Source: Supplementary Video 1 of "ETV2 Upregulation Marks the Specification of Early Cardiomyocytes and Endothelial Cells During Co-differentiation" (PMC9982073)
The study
The authors differentiate human induced pluripotent stem cells (hiPSCs) into endothelial cells and cardiomyocytes in the same dish, and ask how expression of the transcription factor ETV2 relates to the choice between these fates. They use single-cell and bulk RNA sequencing and a new fluorescent reporter line.

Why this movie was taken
It is part of the characterization of the reporter line (NCRM1 hiPSCs). P2A-mCherry with a nuclear localization signal was inserted before the stop codon of the endogenous ETV2 gene, in both alleles, so mCherry (red) is made as a separate protein when ETV2 is expressed. Red is overlaid on a grey transmitted-light image; one field, one panel. In the protocol, cells are seeded on Matrigel on day -1, given BMP4, activin A and CHIR99021 on day 0, XAV939 and VEGF on day 3, and fresh VEGF medium from day 6. The imager was probably an Incucyte live-cell system. The days covered, frame interval and scale are not given.

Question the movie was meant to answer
When and where does the ETV2 reporter signal appear during differentiation, and how does it change over time?

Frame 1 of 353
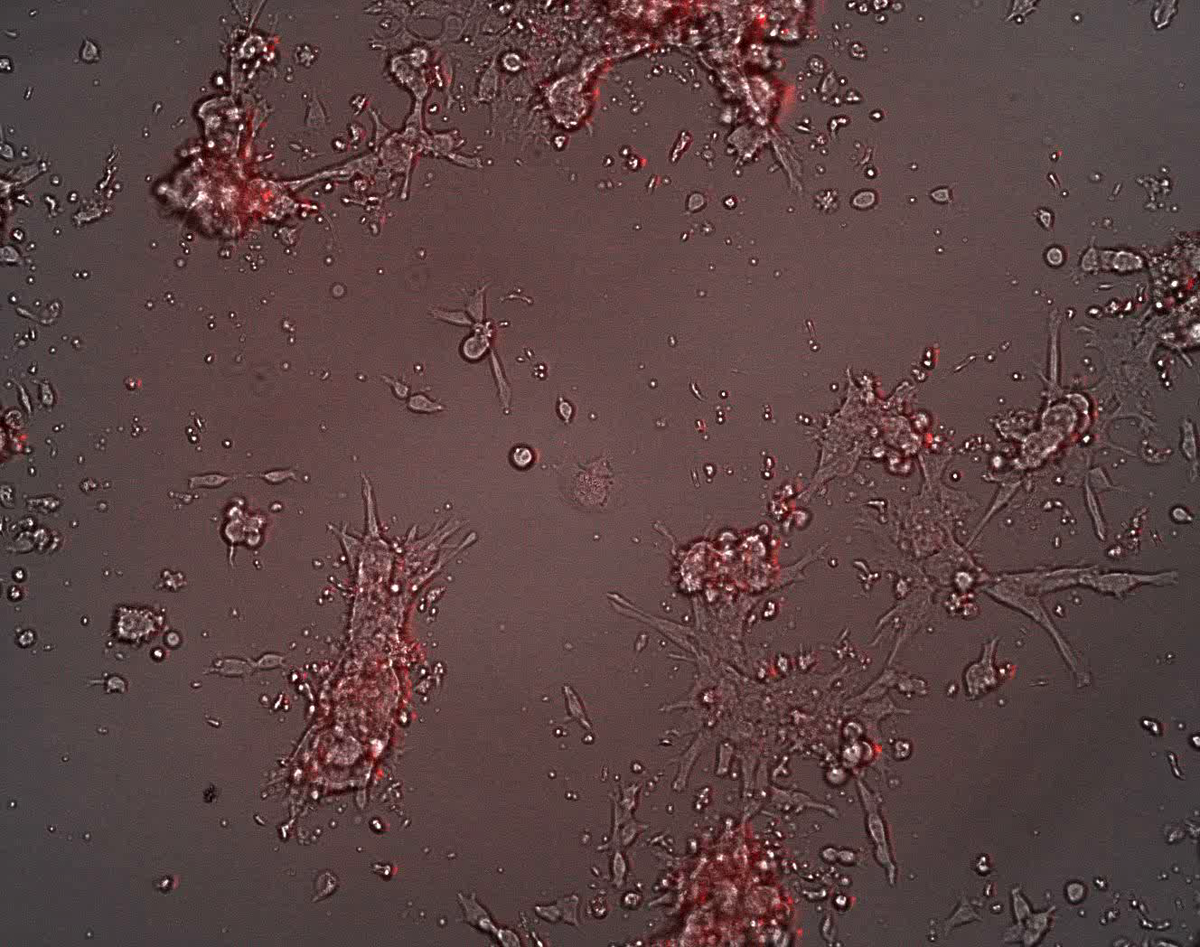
These hiPSCs are being pushed toward mesoderm and then toward two cardiovascular fates, endothelium and heart muscle. BMP4, activin A and CHIR99021 (which activates Wnt signalling) induce mesoderm; XAV939 then blocks Wnt, favouring cardiac fate, while VEGF supports endothelium. In other work, ETV2 is a pioneer-type ETS factor switched on briefly in mesodermal progenitors, where it opens endothelial and blood genes such as KDR and TAL1. Here each ETV2 transcript also encodes a separate nuclear mCherry, so nuclear signal reports ETV2 expression, but with a lag for maturation, and it can outlast ETV2 itself because mCherry is stable.

The culture is sparse and probably early in the protocol. Cells survive as compact, multilayered islands that send spiky protrusions onto the Matrigel at their edges, with spindle-shaped single cells and pairs between them. Many rounded cells and fragments suggest substantial death, perhaps from seeding or the strong induction. The mCherry-channel signal is hazy over the thickest clumps and sharp on some round bodies, without clear nuclei, and the flat spread cells are essentially negative. Autofluorescence from piled or dying cells probably explains most of it, so convincing ETV2 activation is not yet evident; discrete bright nuclei would be the test.

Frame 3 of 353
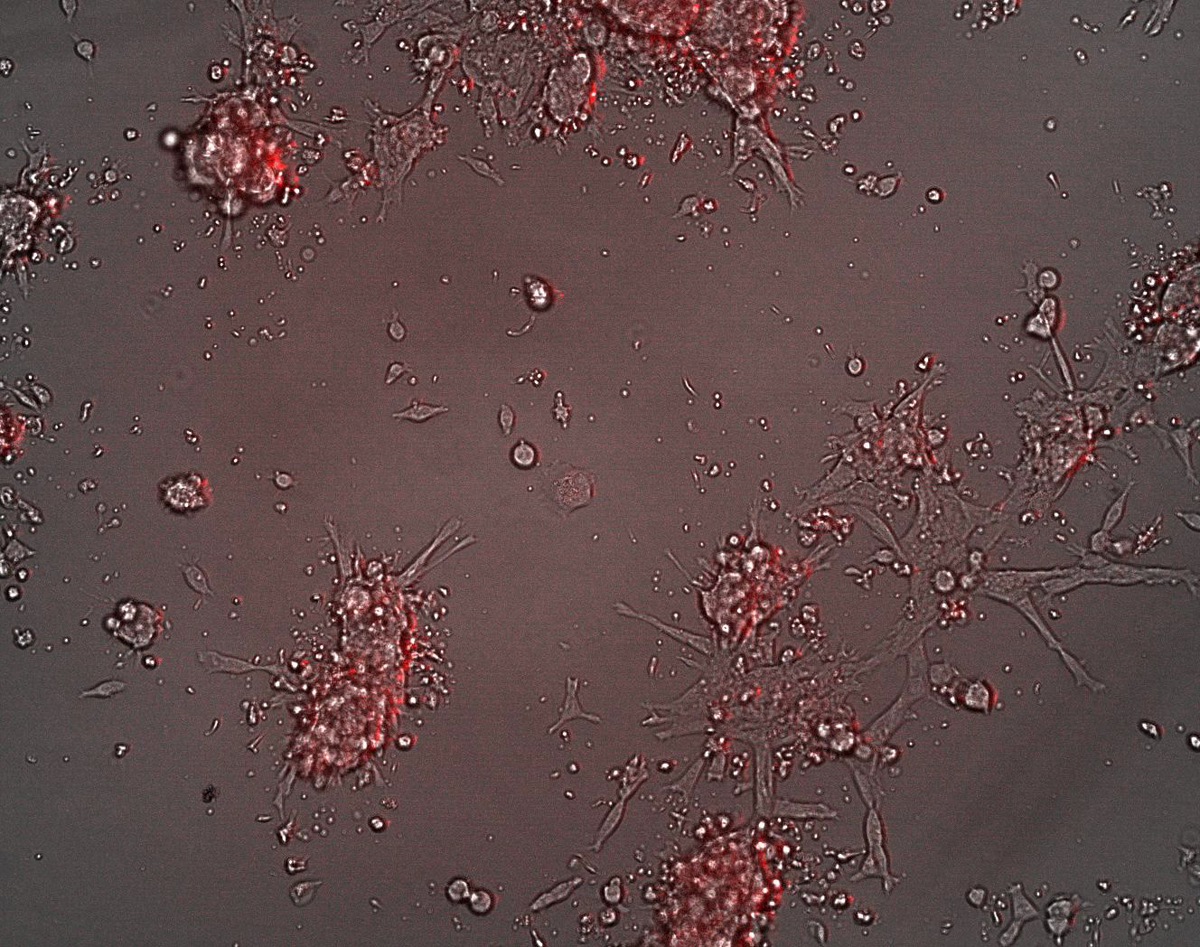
The islands are contracting into tighter mounds while the cells around them keep crawling. The island that was tethered to a neighbour by a stretched cellular bridge has lost that link and rounded up, and the long colony has shortened and thickened, though it keeps anchoring spikes at one end. The small four-lobed cluster has also become a compact ball. Cell-cell adhesion combined with actomyosin tension, outpulling the grip on Matrigel, would explain this; in other work hiPSCs hold together through E-cadherin. The spread, stellate group stays flat, so adhesion wins there. Isolated cells change shape and position between frames, and the multipolar group in the open area has pulled in to a rounded body, through detachment, division or early death.

ETV2 activation is still not convincing. The mCherry-channel signal looks stronger on the thickened islands, but it is not nuclear and tends to lie along the same side of clumps and debris, favouring autofluorescence or an optical offset over reporter expression.

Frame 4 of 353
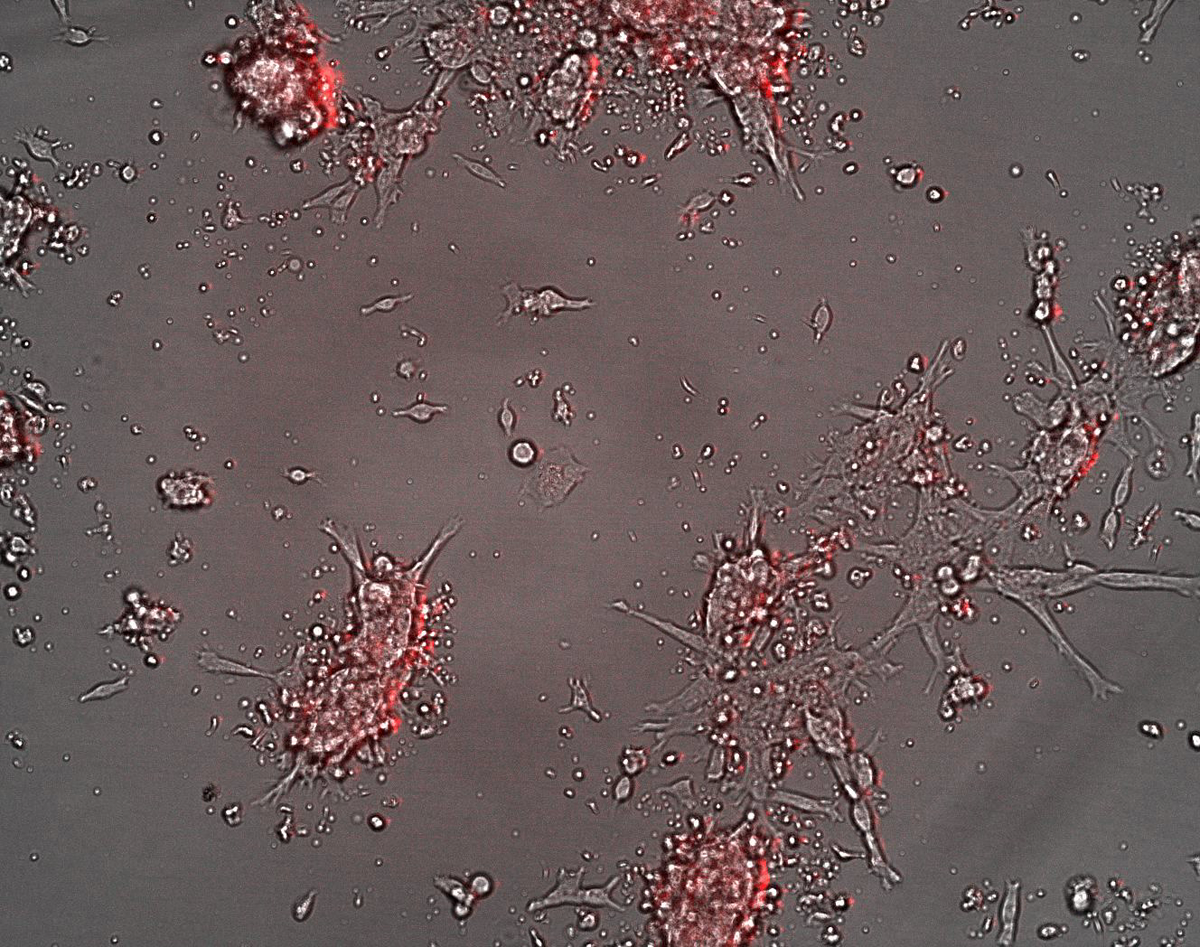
Single cells are regaining their grip on the Matrigel while a whole island is pulled across it. The rounded body in the open area has re-spread into an elongated group with a broad, ruffled end and a tapered one, so its earlier rounding was reversible (transient detachment or division), not early death. Nearby, a rounded cell has become a bipolar spindle and the flat cell has spread wider, while the three-armed cell below has drawn in. This turnover of shape fits cycles of integrin adhesion and actomyosin contraction, probably in motile cells losing epithelial character.

The large island near the upper edge has shifted as a unit by about its own width, losing its lower tether, while neighbouring islands barely moved. Probably contraction toward its remaining attachments dragged it once that anchor failed.

ETV2 activation is still not evident: the mCherry-channel signal remains on the same side of the island after it moved, and spread cells show no bright nuclei.

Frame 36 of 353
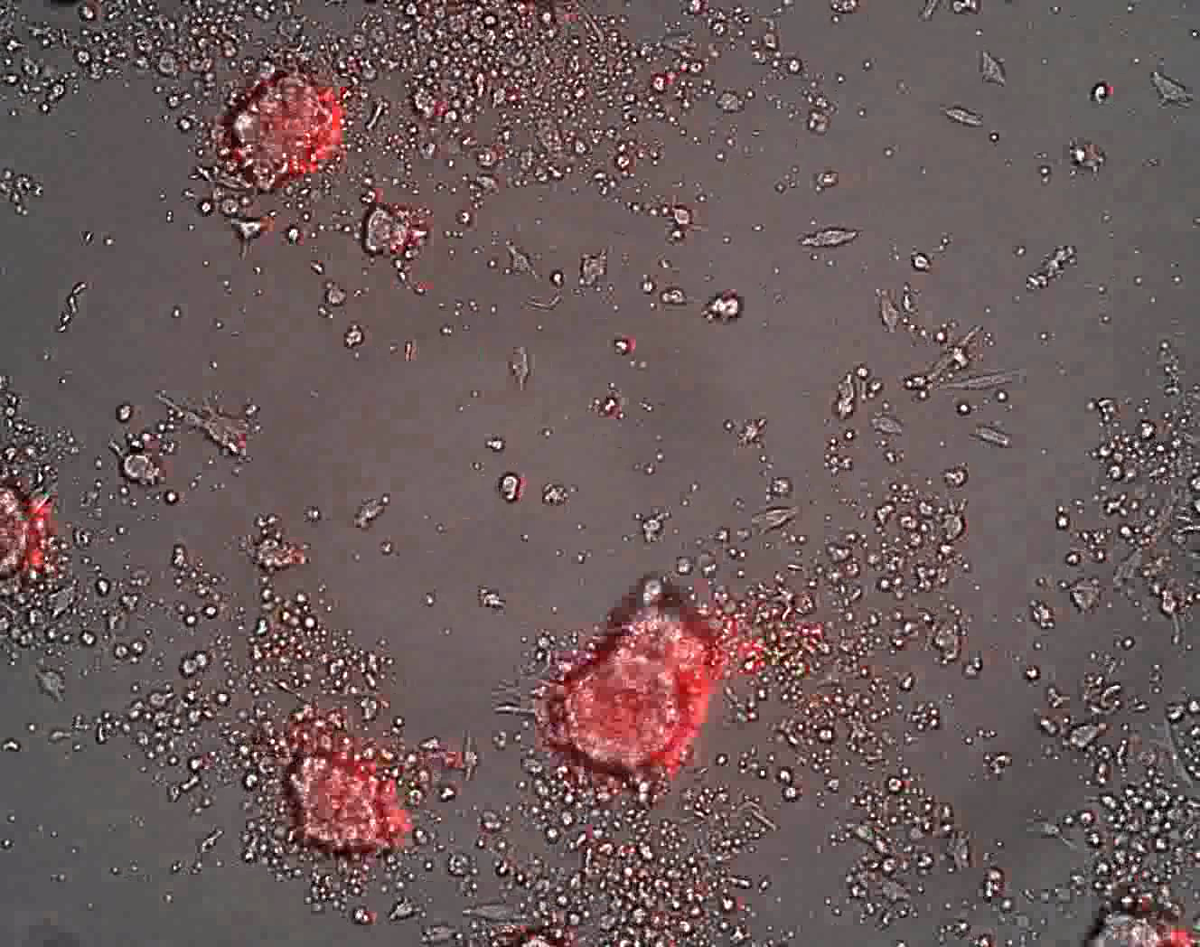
The islands are now coalescing: cell-cell cohesion and contraction have outcompeted spreading on Matrigel. The long colony rounded up first. The flat, stellate network then narrowed into a taut strand between two islands and shortened abruptly, pulling the island at its far end onto the lower mass, where it sat as a dome before the two merged into one large, smooth-edged aggregate. Actomyosin tension through cadherin junctions probably drove this, with fusion then minimizing free surface as in other cohesive tissues. So the earlier reading that adhesion wins in the stellate group held only briefly. The large upper island also withdrew from view.

Their former footprints are littered with small round bodies, far more than before, probably dying cells and fragments left behind as the sheets detached. Isolated spindle cells survive and keep moving.

ETV2 activation remains unproven: stronger mCherry-channel signal on the merged aggregate follows its thickness, still lies partly along the same edge, and resolves no nuclei.

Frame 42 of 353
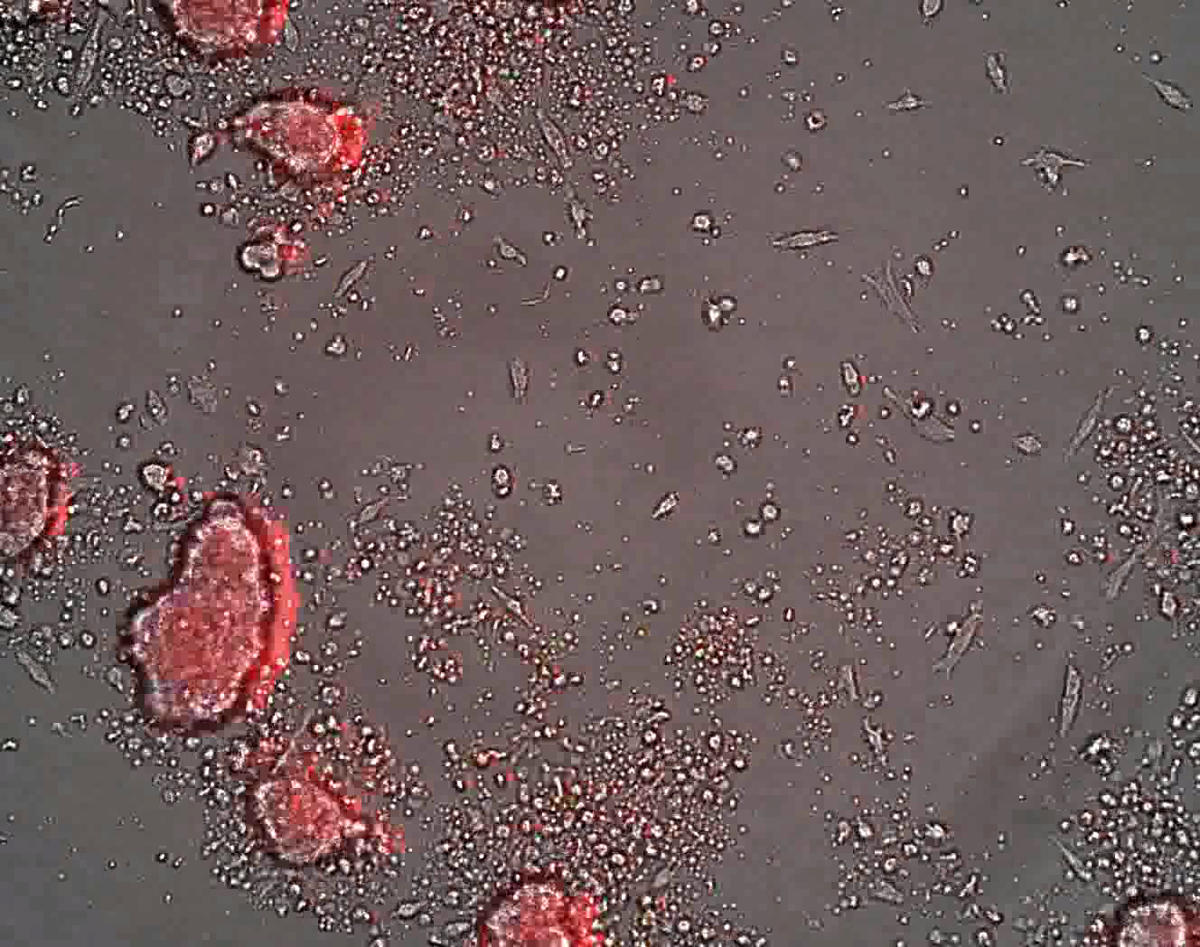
The merged aggregate has lost its hold on the Matrigel and is now probably lying loose. Its anchoring protrusions disappeared first. The mass then rounded, blurred as if lifting from the focal plane, and shifted by just under one diameter, exposing a patch of small round bodies where it had sat. Then it jumped about two of its own diameters in one step and now lies in focus as a smooth, two-lobed body. Neighbouring islands and spindle cells stayed put, so the field did not shift. Contraction probably overcame the last integrin attachments, and fluid motion could then have carried and rolled it; crawling would not explain the jump. The two lobes may be the incompletely fused islands seen from another side, if this is the same aggregate. The small satellite cluster also rounded and moved, but gradually, which fits traction or tethering.

ETV2 activation is still unproven: the mCherry-channel crescent stays on the same side despite the aggregate's changed orientation and extends past its edge, strengthening the case for an optical offset. The spread cells show no bright nuclei.

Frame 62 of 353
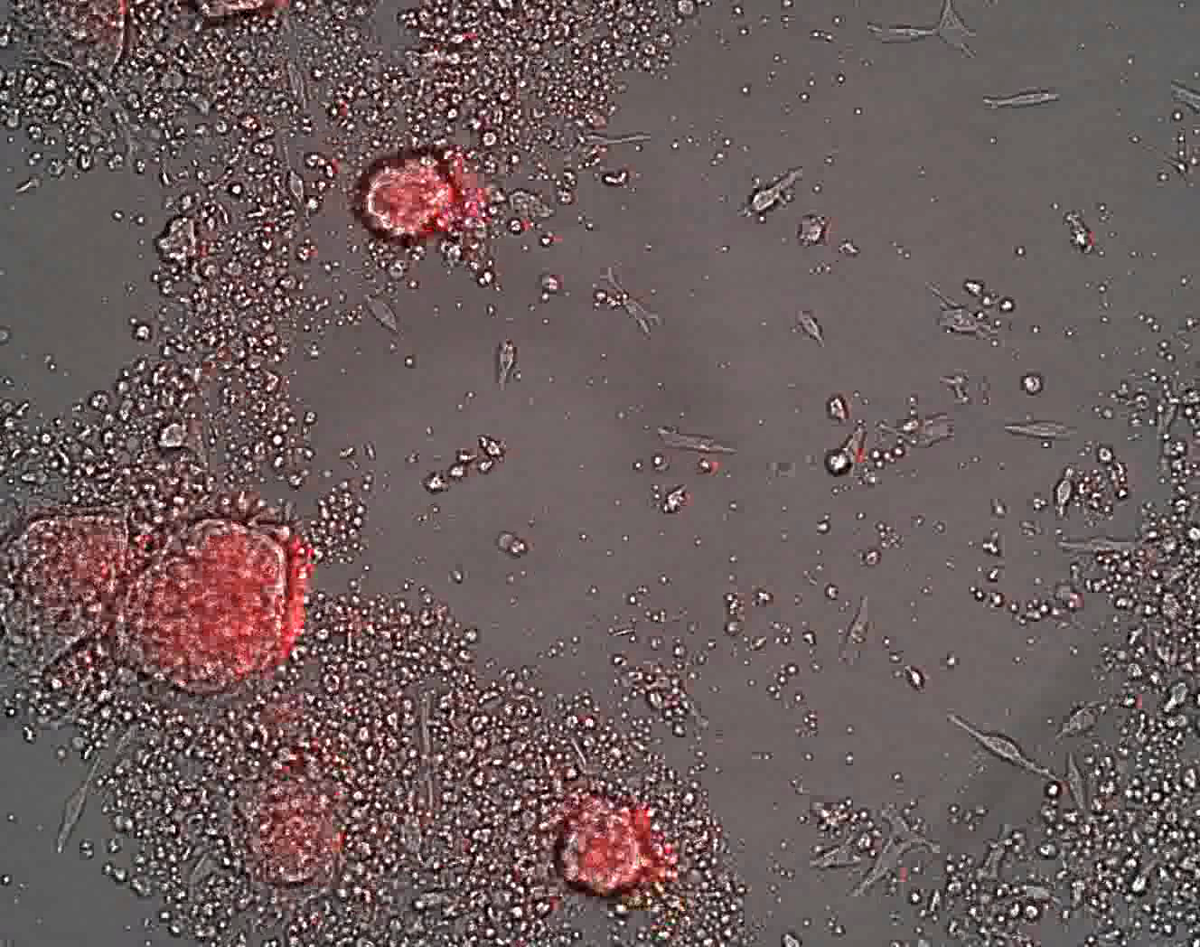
The large aggregate has finished rounding and then regained its grip on the Matrigel. Its two lobes first smoothed into one ovoid, consistent with completed tissue fusion under cell-cell cohesion. It then broadened, lost its dark, steep rim and revealed a cobbled surface of individual cells, so the mass is flattening as adhesion begins to outcompete contraction. Its left neighbour spread at the same time until the two met, and the small island below flattened too. If the aggregate was loose earlier, detachment was reversible and its cells remained viable. Two other islands stay compact balls and shift gradually; each balance of adhesion and tension is probably local.

Small round bodies have thickened around the islands while the central area cleared. Loose dead cells and fragments were probably swept together, though continued death may add to them. Spindle cells persist in the open area.

ETV2 activation is still unproven: the mCherry-channel signal is mottled over the spreading mass and fainter over its flattening neighbours, fitting a thickness effect, with no discrete nuclei.

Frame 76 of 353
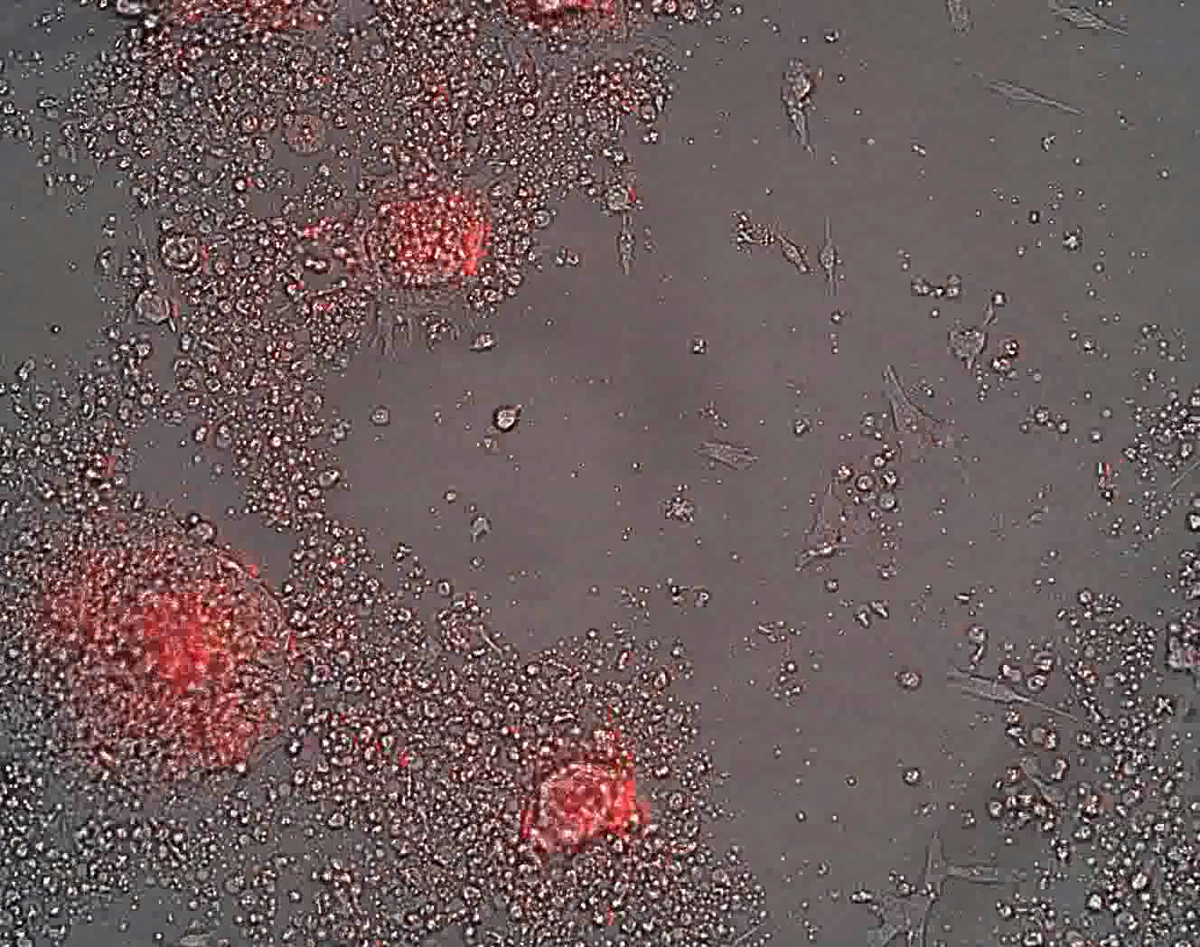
Three islands have become one tissue, which is now settling onto the Matrigel. The large aggregate and its left neighbour lost their boundary first. The small lower island then moved up, touched them and was absorbed within a few frames; its seam disappeared as the outline became a single broad dome. Cadherin adhesion and cortical tension probably drove the fusion, with traction from cells bridging the gap as a likely way of drawing the small island in. The mass has since lost its steep rim and looks granular, consistent with flattening, perhaps with dead cells lying on top.

The upper ball flattened later, with spindle-like cells or protrusions fanning from its lower edge, so its cells have regained grip and may be starting to migrate out. The lower-right ball remains compact, so this switch is not synchronous.

ETV2 activation is still unproven. The mCherry-channel signal is now strongest at the centre of the fused mass, probably its thickest part, and the side crescent there has faded. No discrete nuclei are resolved.

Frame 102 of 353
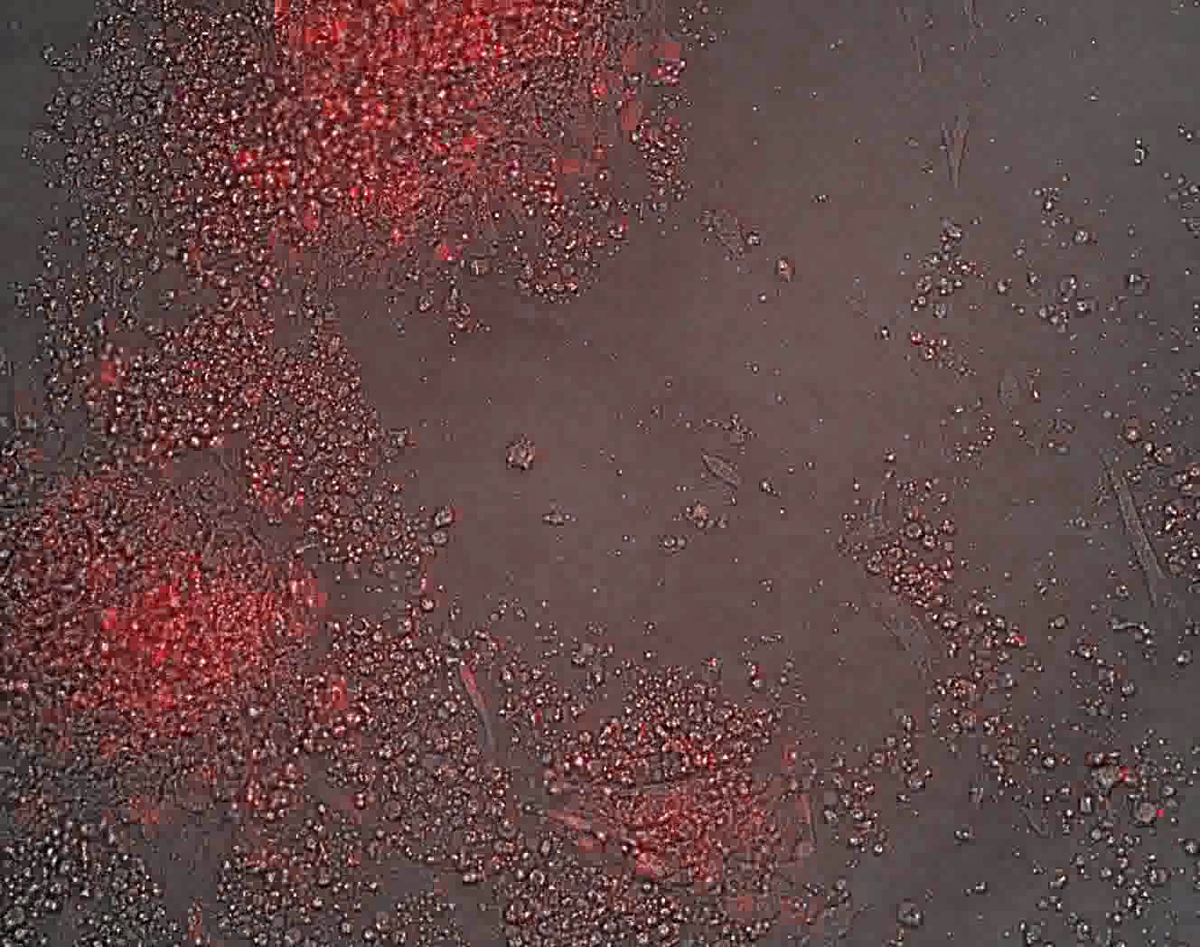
The islands have switched from compact mounds to spreading sheets, as cell-matrix adhesion and migration outcompete contraction. The upper ball flattened first, and its cells fanned onto the Matrigel beneath the loose round bodies. A larger mass then advanced from beyond the upper edge and merged with it. The lower-right ball held out longest, then lost its steep rim within a few frames and sent out flat, elongated cells. This fits mesoderm-like cells gaining motility through an epithelial-to-mesenchymal transition, though no marker here shows that.

ETV2 activation is now more plausible. mCherry-channel signal appears in thin, spread cells at the island margins, where tissue thickness cannot explain it. The clearest case is a spindle cell lying between the left mass and the lower-right island: from about frame 92 it carries one compact patch in its middle, with nearly negative ends, as a nuclear reporter should look. It kept that patch while moving and elongating, and it had it before the late, field-wide rise in haze that inflates the final signal. Most isolated spindles in the open area stay nearly negative. Elsewhere signal still fills broader patches or cell bodies, so onset has probably begun, in few cells.

